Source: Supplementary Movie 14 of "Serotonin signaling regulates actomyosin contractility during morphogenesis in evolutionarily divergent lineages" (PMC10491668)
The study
The authors ask whether serotonin and its receptors act on myosin II, cell rearrangement and tissue movement in early embryos, mainly in the Drosophila ectoderm during germ-band (axis) extension, and also in gastrulating chick embryos.

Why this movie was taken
It compares a control embryo with one lacking the serotonin receptor 5HT2B. Top row: control; bottom row: 5HT2B-/- (null mutant). Left column: Sqh::mCherry, the tagged regulatory light chain of myosin II; right column: Ecad::GFP, E-cadherin, which outlines the cells at their junctions. Both are shown in grey. Live 100x spinning-disk imaging of the ectoderm; each frame is a maximum projection of the 10 most apical planes, 0.5 µm apart, taken every 15 s. The printed clock runs from -05:00 to 20:00 (min:sec); the event at time zero is not stated for this movie. Scale bar 10 µm. The embryo axes are not labelled in the frames; elsewhere the paper calls dorsal-ventral oriented junctions vertical.

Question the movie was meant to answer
Does loss of 5HT2B change the amount or distribution of myosin II, at the junctions or in the medial-apical region of the cells, compared with control?

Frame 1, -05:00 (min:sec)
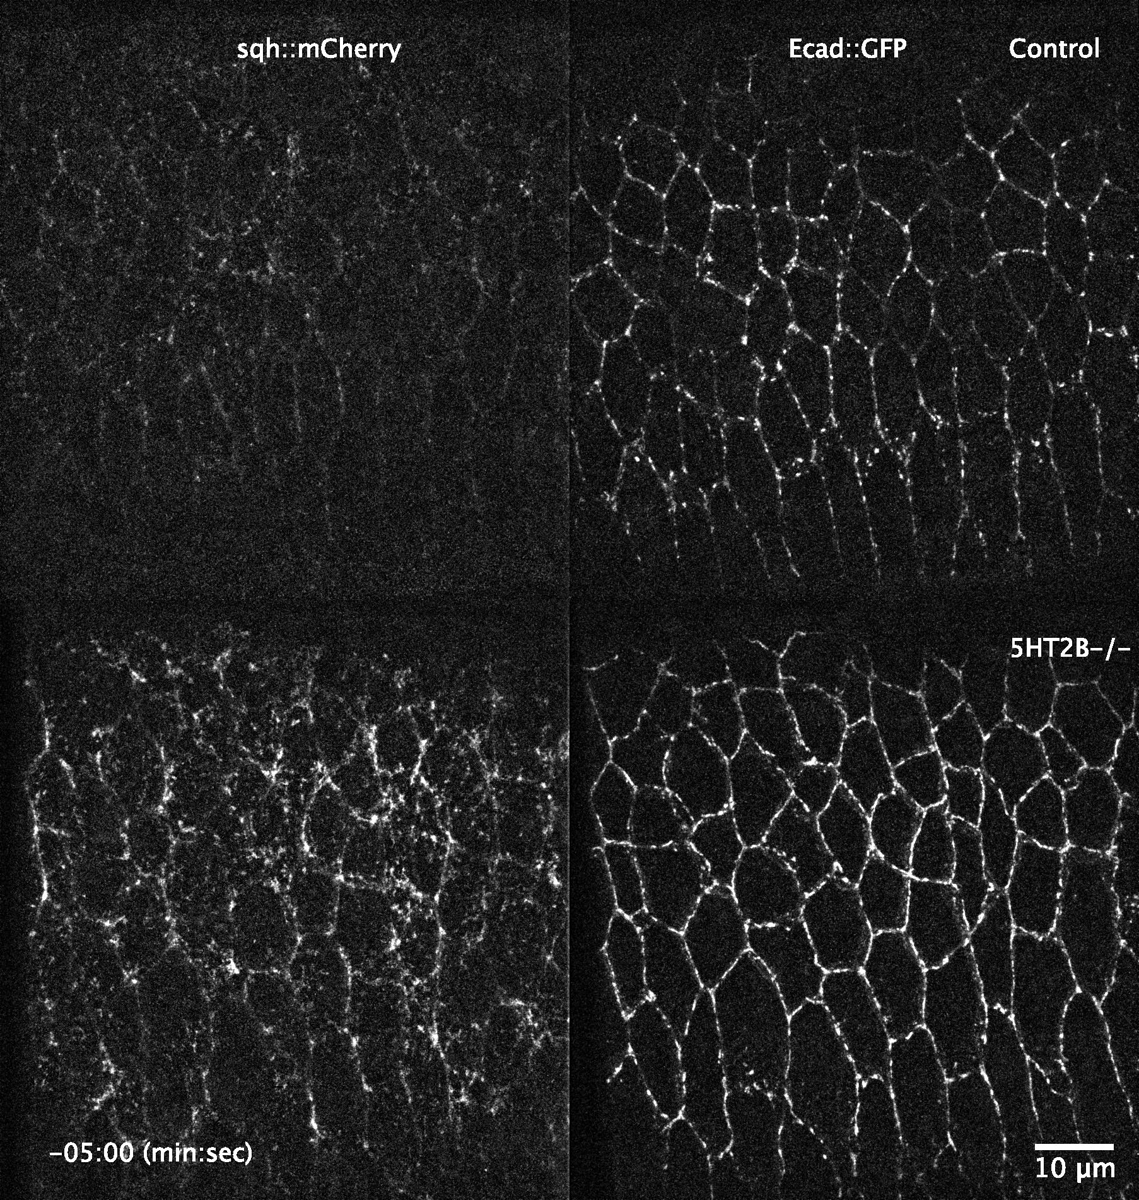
The ectoderm is a single sheet of cells joined by E-cadherin belts, and actomyosin pulls on those belts from two places: cables along the junctions and a pulsing meshwork beneath each free apical surface. In the Drosophila germ band, earlier work shows that Rho1 and Rok activate myosin II through its light chain, Sqh. Myosin enriched on vertical (dorsal-ventral) junctions shrinks them, so cells swap neighbours and the tissue lengthens. GPCR signalling sets how much Rho1 is active, and this experiment asks whether the serotonin receptor 5HT2B belongs to that control.

At -05:00 the control cells have assembled little apical myosin: Sqh is faint, mostly along scattered junctions, with few medial clusters. The 5HT2B-/- cells already carry much more, in bright junctional stretches, many of them on the long, probably vertical sides, and in clumps over the apical surfaces. Their E-cadherin outlines are also more continuous, whereas the control's are patchy and dotted. Cells near the lower edge of both fields are elongated, perhaps stretched by mesoderm invaginating nearby. The mutant excess could reflect lost restraint on Rho1, but one frame cannot exclude a slightly older embryo or a different focal depth.

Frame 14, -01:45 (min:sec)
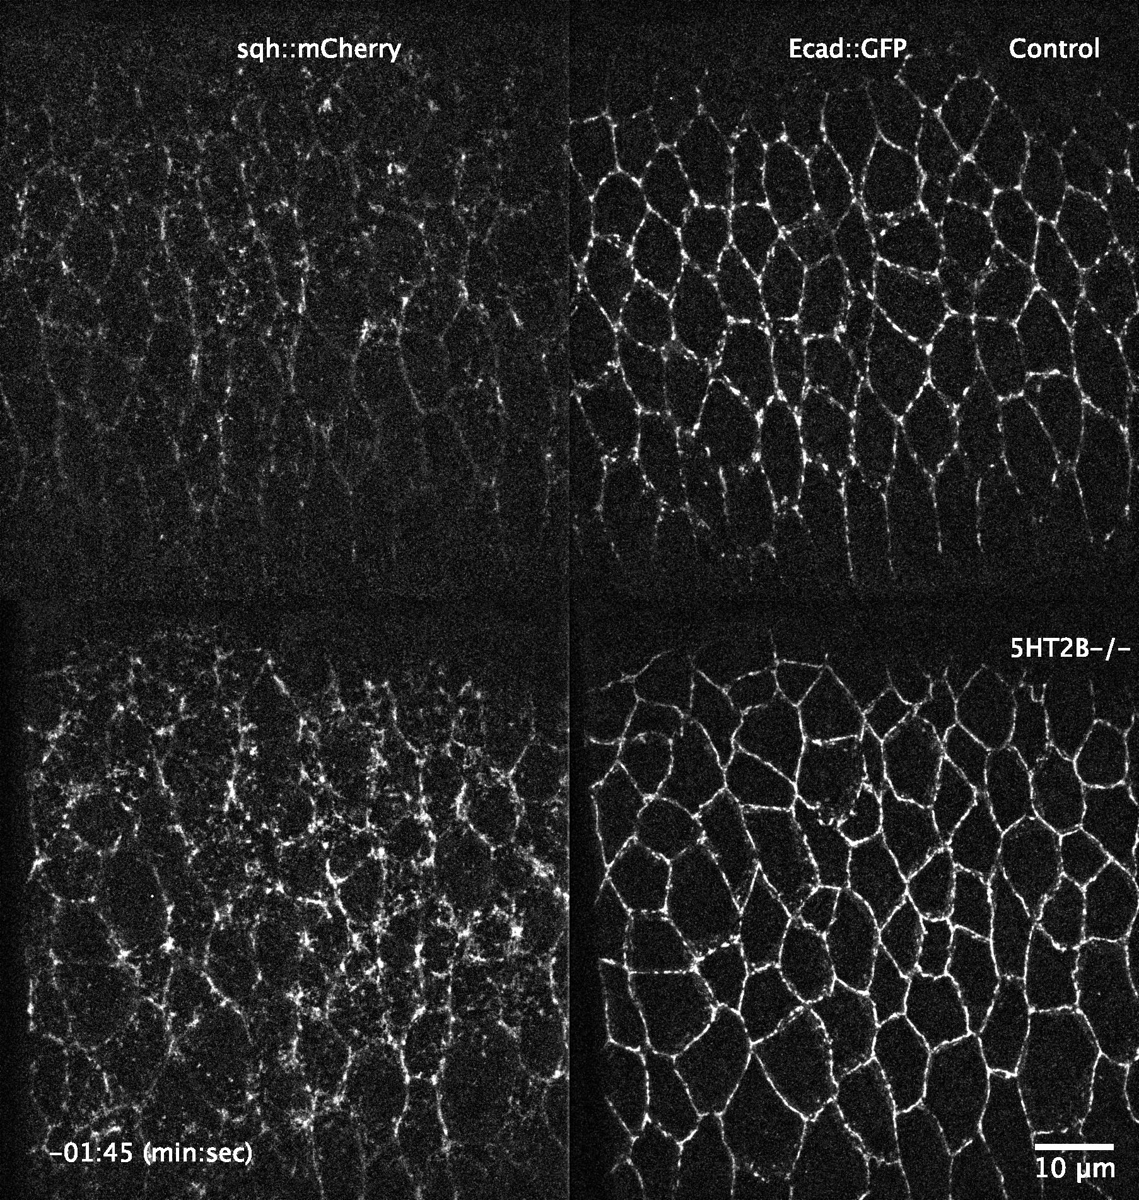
The control ectoderm is being pulled bodily toward its stretched edge while it starts to recruit myosin II. Its cells sweep about 16 µm that way in this interval, accelerating to about 8 µm/min, and those nearest the edge move furthest, so the sheet lengthens by roughly 4% a minute along that direction. In other Drosophila embryos the invaginating mesoderm stretches the ectoderm like this early in germ-band extension (PMC11081494). Sqh rises from almost nothing into thin, broken lines, mostly on probable vertical junctions, with a few small medial clusters, probably through rising Rho1-Rok activity. E-cadherin belts become more complete, so part of the earlier difference probably reflected stage or focus.

5HT2B-/- cells start high and rise by about another third along junctions; medial clumps change position and shape, as expected of a turning-over network. They also move about 13 µm toward the edge, but the sweep is already slowing and the tissue already shortens in that direction. The mutant therefore appears mechanically older by at least three to four minutes.

The control at -01:45 is still below the mutant's -05:00 level, but an age difference of this size could explain much of the excess seen so far.

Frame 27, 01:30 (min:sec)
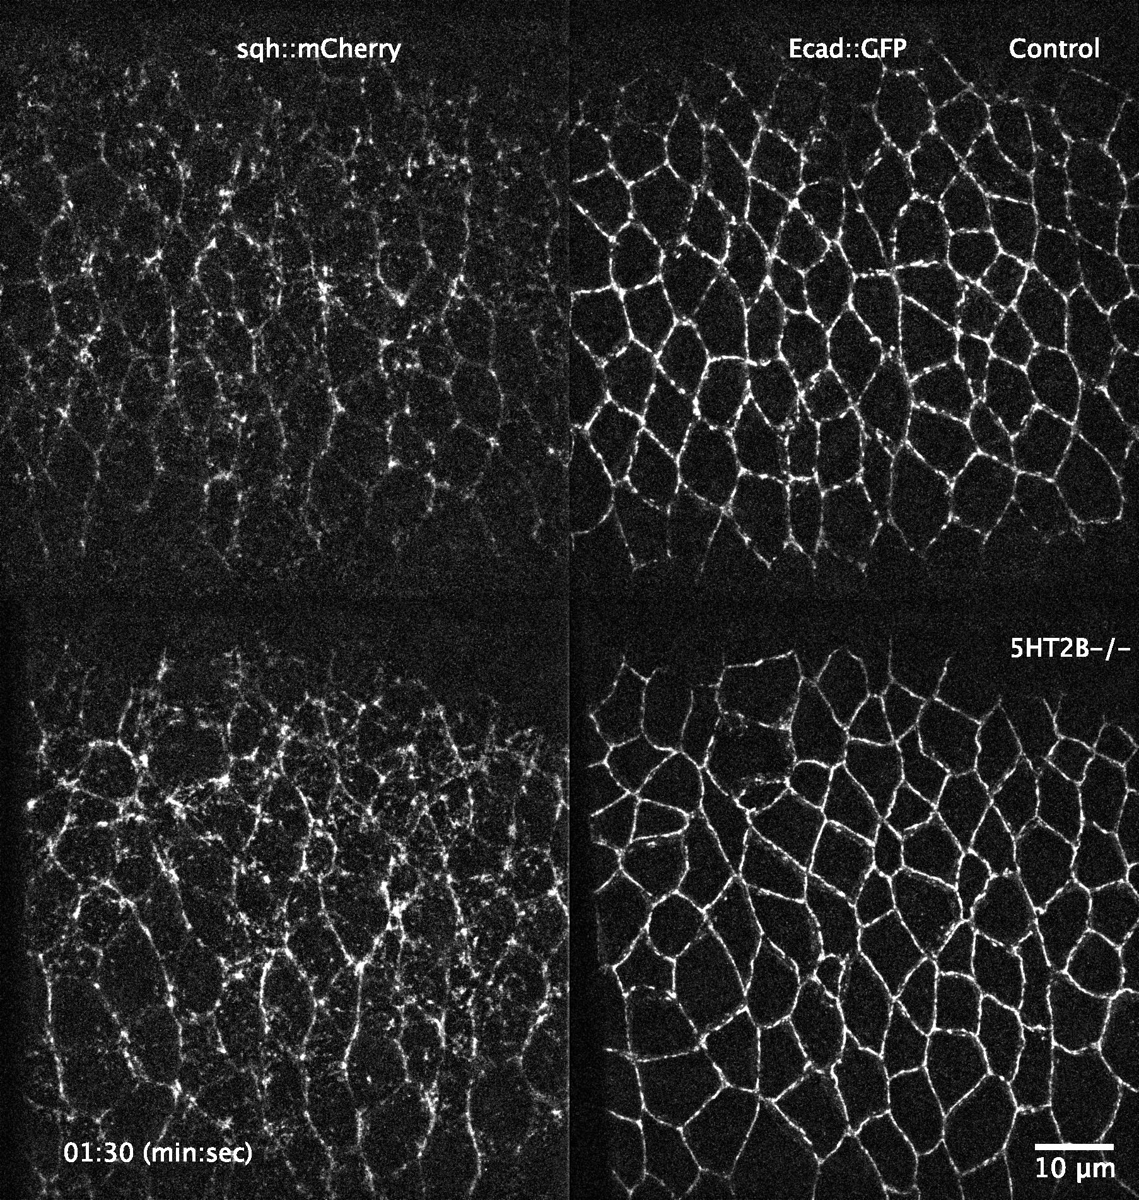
The control ectoderm switches from being stretched to converging, and its junctional actomyosin keeps building. From about -01:00 the cells farther from the stretched edge move toward it faster than those beside it, so the sheet now shortens in that direction by about 5% a minute, as wild-type germ band does once mesoderm pulling ends (PMC11081494). The whole sheet still sweeps some 20 µm that way. Sqh forms longer, more continuous lines on probable vertical junctions, with brighter vertices and scattered medial clusters, fitting rising Rho1-Rok activity, though Rho1 itself is not imaged.

5HT2B-/- cells travel about half as far and converge at a similar rate. Their junctional Sqh creeps up only slightly. Medial clumps gather and disperse over about a minute, so the excess turns over. Lines of Sqh run along successive vertical junctions while many transverse junctions stay weaker, so losing the receptor seems to raise myosin amount without abolishing its polarity.

The control passes at about -01:00 a turning point that the mutant had passed before -05:00. Comparing the two about five minutes apart leaves roughly a quarter more myosin in the mutant rather than twice as much, so stage accounts for much of the early gap.

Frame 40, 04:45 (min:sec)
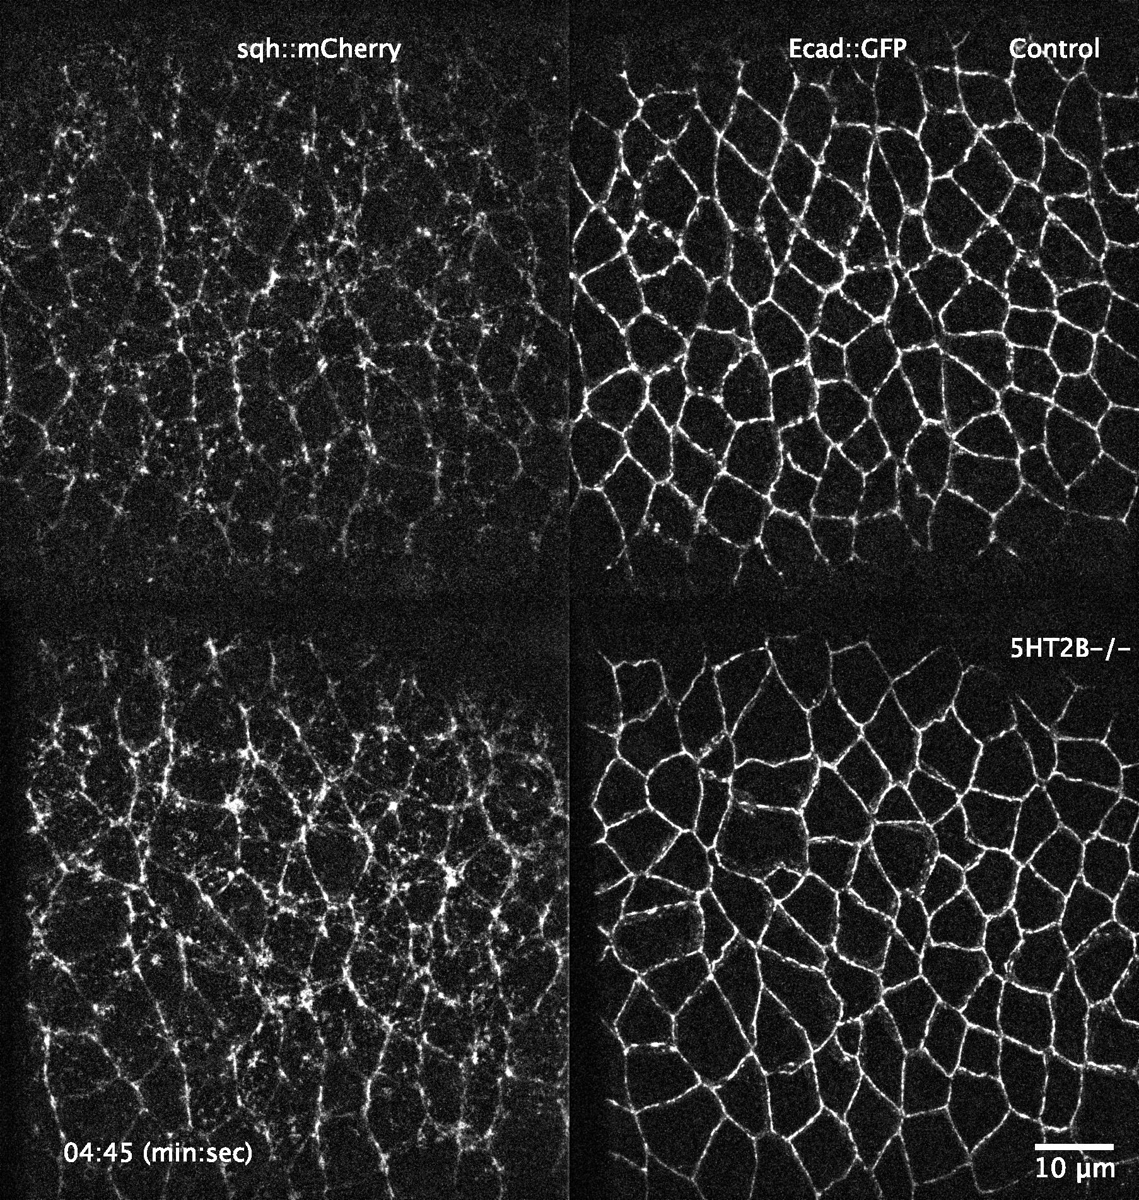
Control cells slow their sweep toward the edge and settle into convergence and extension, while junctional actomyosin pauses in its rise. The sheet moves at about 3 µm/min, half its earlier speed, narrowing by about 5% and lengthening by about 3% a minute. Sqh flickers among medial clusters, vertices and broken lines along vertical junctions; the junctional pool is no brighter than at 01:30, and the medial pool rises only slightly. Neither is near the mutant's level, so a difference in age no longer explains the whole excess. E-cadherin outlines are similarly bright in both embryos, so focal depth is a poor explanation too, although embryo-to-embryo variation remains.

5HT2B-/- cells keep about 1.7 times the control's junctional and 1.5 times its medial myosin. Junctional myosin is the more stable: long lines along vertical junctions, and a ring around one central cell with little medial Sqh, last for minutes, while medial clumps come and go faster. Several transverse junctions are bright too, so polarity persists but is not strict. This sheet narrows and lengthens at nearly the control's rate, so the extra myosin neither blocks nor clearly speeds local tissue change. Losing the receptor may raise the set point of myosin activation. Both sheets stay sealed.

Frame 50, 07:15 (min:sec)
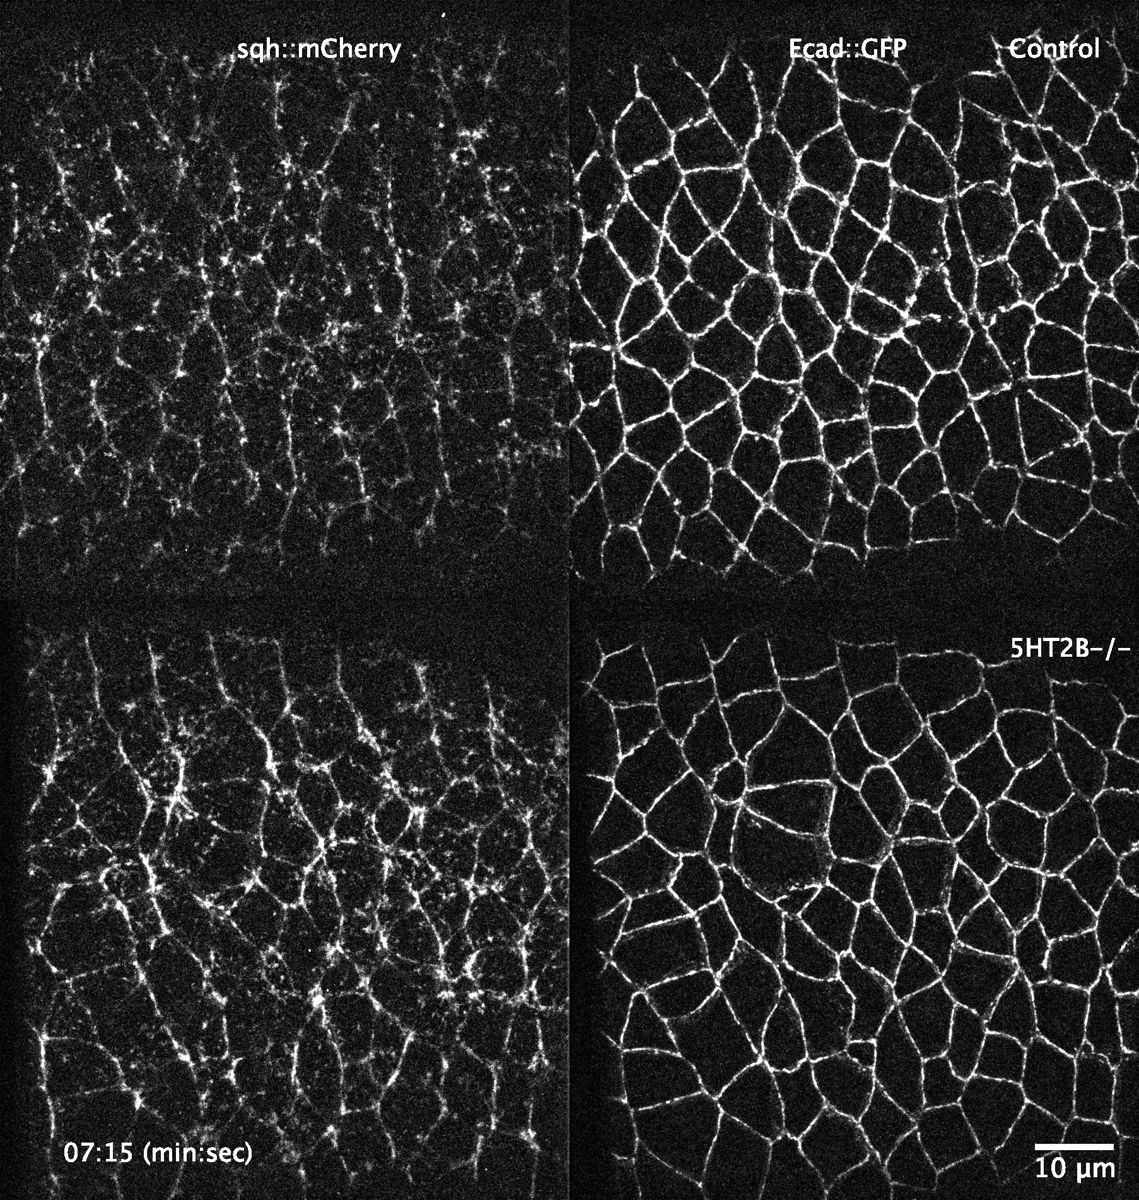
Control cells are exchanging neighbours as the sheet turns from sweeping toward its stretched edge to sliding along its long axis, about 8 µm in this interval. Toward one side of the field, a short vertical junction closes within the first minute, and several cells then meet at a single vertex that is still unresolved at 07:15. In germ-band extension, such multicellular vertices form when vertical junctions shrink, and resolve by growing a new contact along the axis. Control Sqh flickers but again rises by about a tenth, with broken vertical lines standing out more.

5HT2B-/- cells still carry more myosin, about 1.6 times the control's along junctions. They also exchange neighbours: beside the large central cell, four cells meet at a point around 05:45, and by 06:30 a new transverse contact about 2 µm long separates two of them. Loss of the receptor therefore does not prevent this step.

Control cells near the vertex have travelled roughly 10 µm, the mutant's central cells about 3 µm. Most of that difference is the sheet being carried along as a whole; locally the mutant lengthens and narrows at about two thirds of the control's rate. Neither field's position along the embryo is known, so this does not yet show impaired extension.

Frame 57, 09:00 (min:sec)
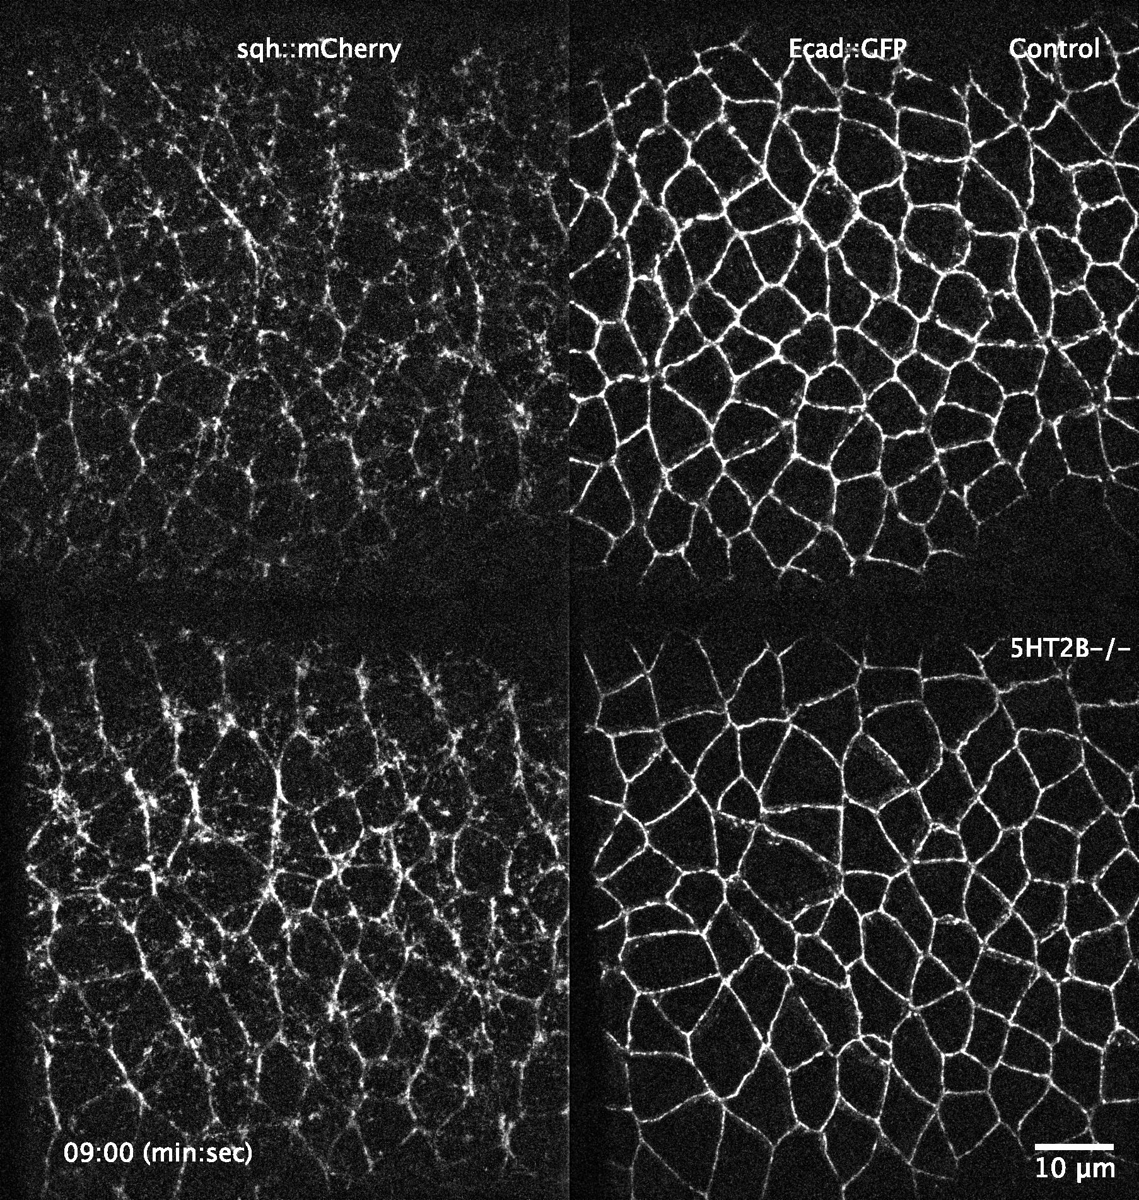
Control cells keep moving and converging while their actomyosin creeps upward, most clearly over the apices. Cells around the multicellular vertex with a dotted E-cadherin contact beside it travel another 10 µm or so. That vertex stays unresolved, so local pulling has not yet produced a clear new contact. Cells farther from the formerly stretched edge shift toward it more than those nearest it, as expected of convergence, though curvature could contribute. Control Sqh keeps turning over: vertical lines break and re-form, and a transverse junction briefly becomes bright at 09:00, so polarity is a bias rather than a rule here too.

5HT2B-/- cells remain about 1.5 times richer in junctional myosin, but the medial pools of the two embryos are drawing together because the control's has grown. Dispersed mutant clumps are prominent around 07:45 to 08:00, while lines along vertical junctions stand out at 09:00. The contact that opened beside the large central cell lengthens to about 3 µm. The mutant sheet drifts only 2 to 3 µm, yet it narrows almost as fast as the control, about 5% a minute, and lengthens at nearly two thirds of the control's rate. The low displacement thus mostly reflects less bulk transport, perhaps because this region lies elsewhere in the embryo, rather than stalled local contraction.

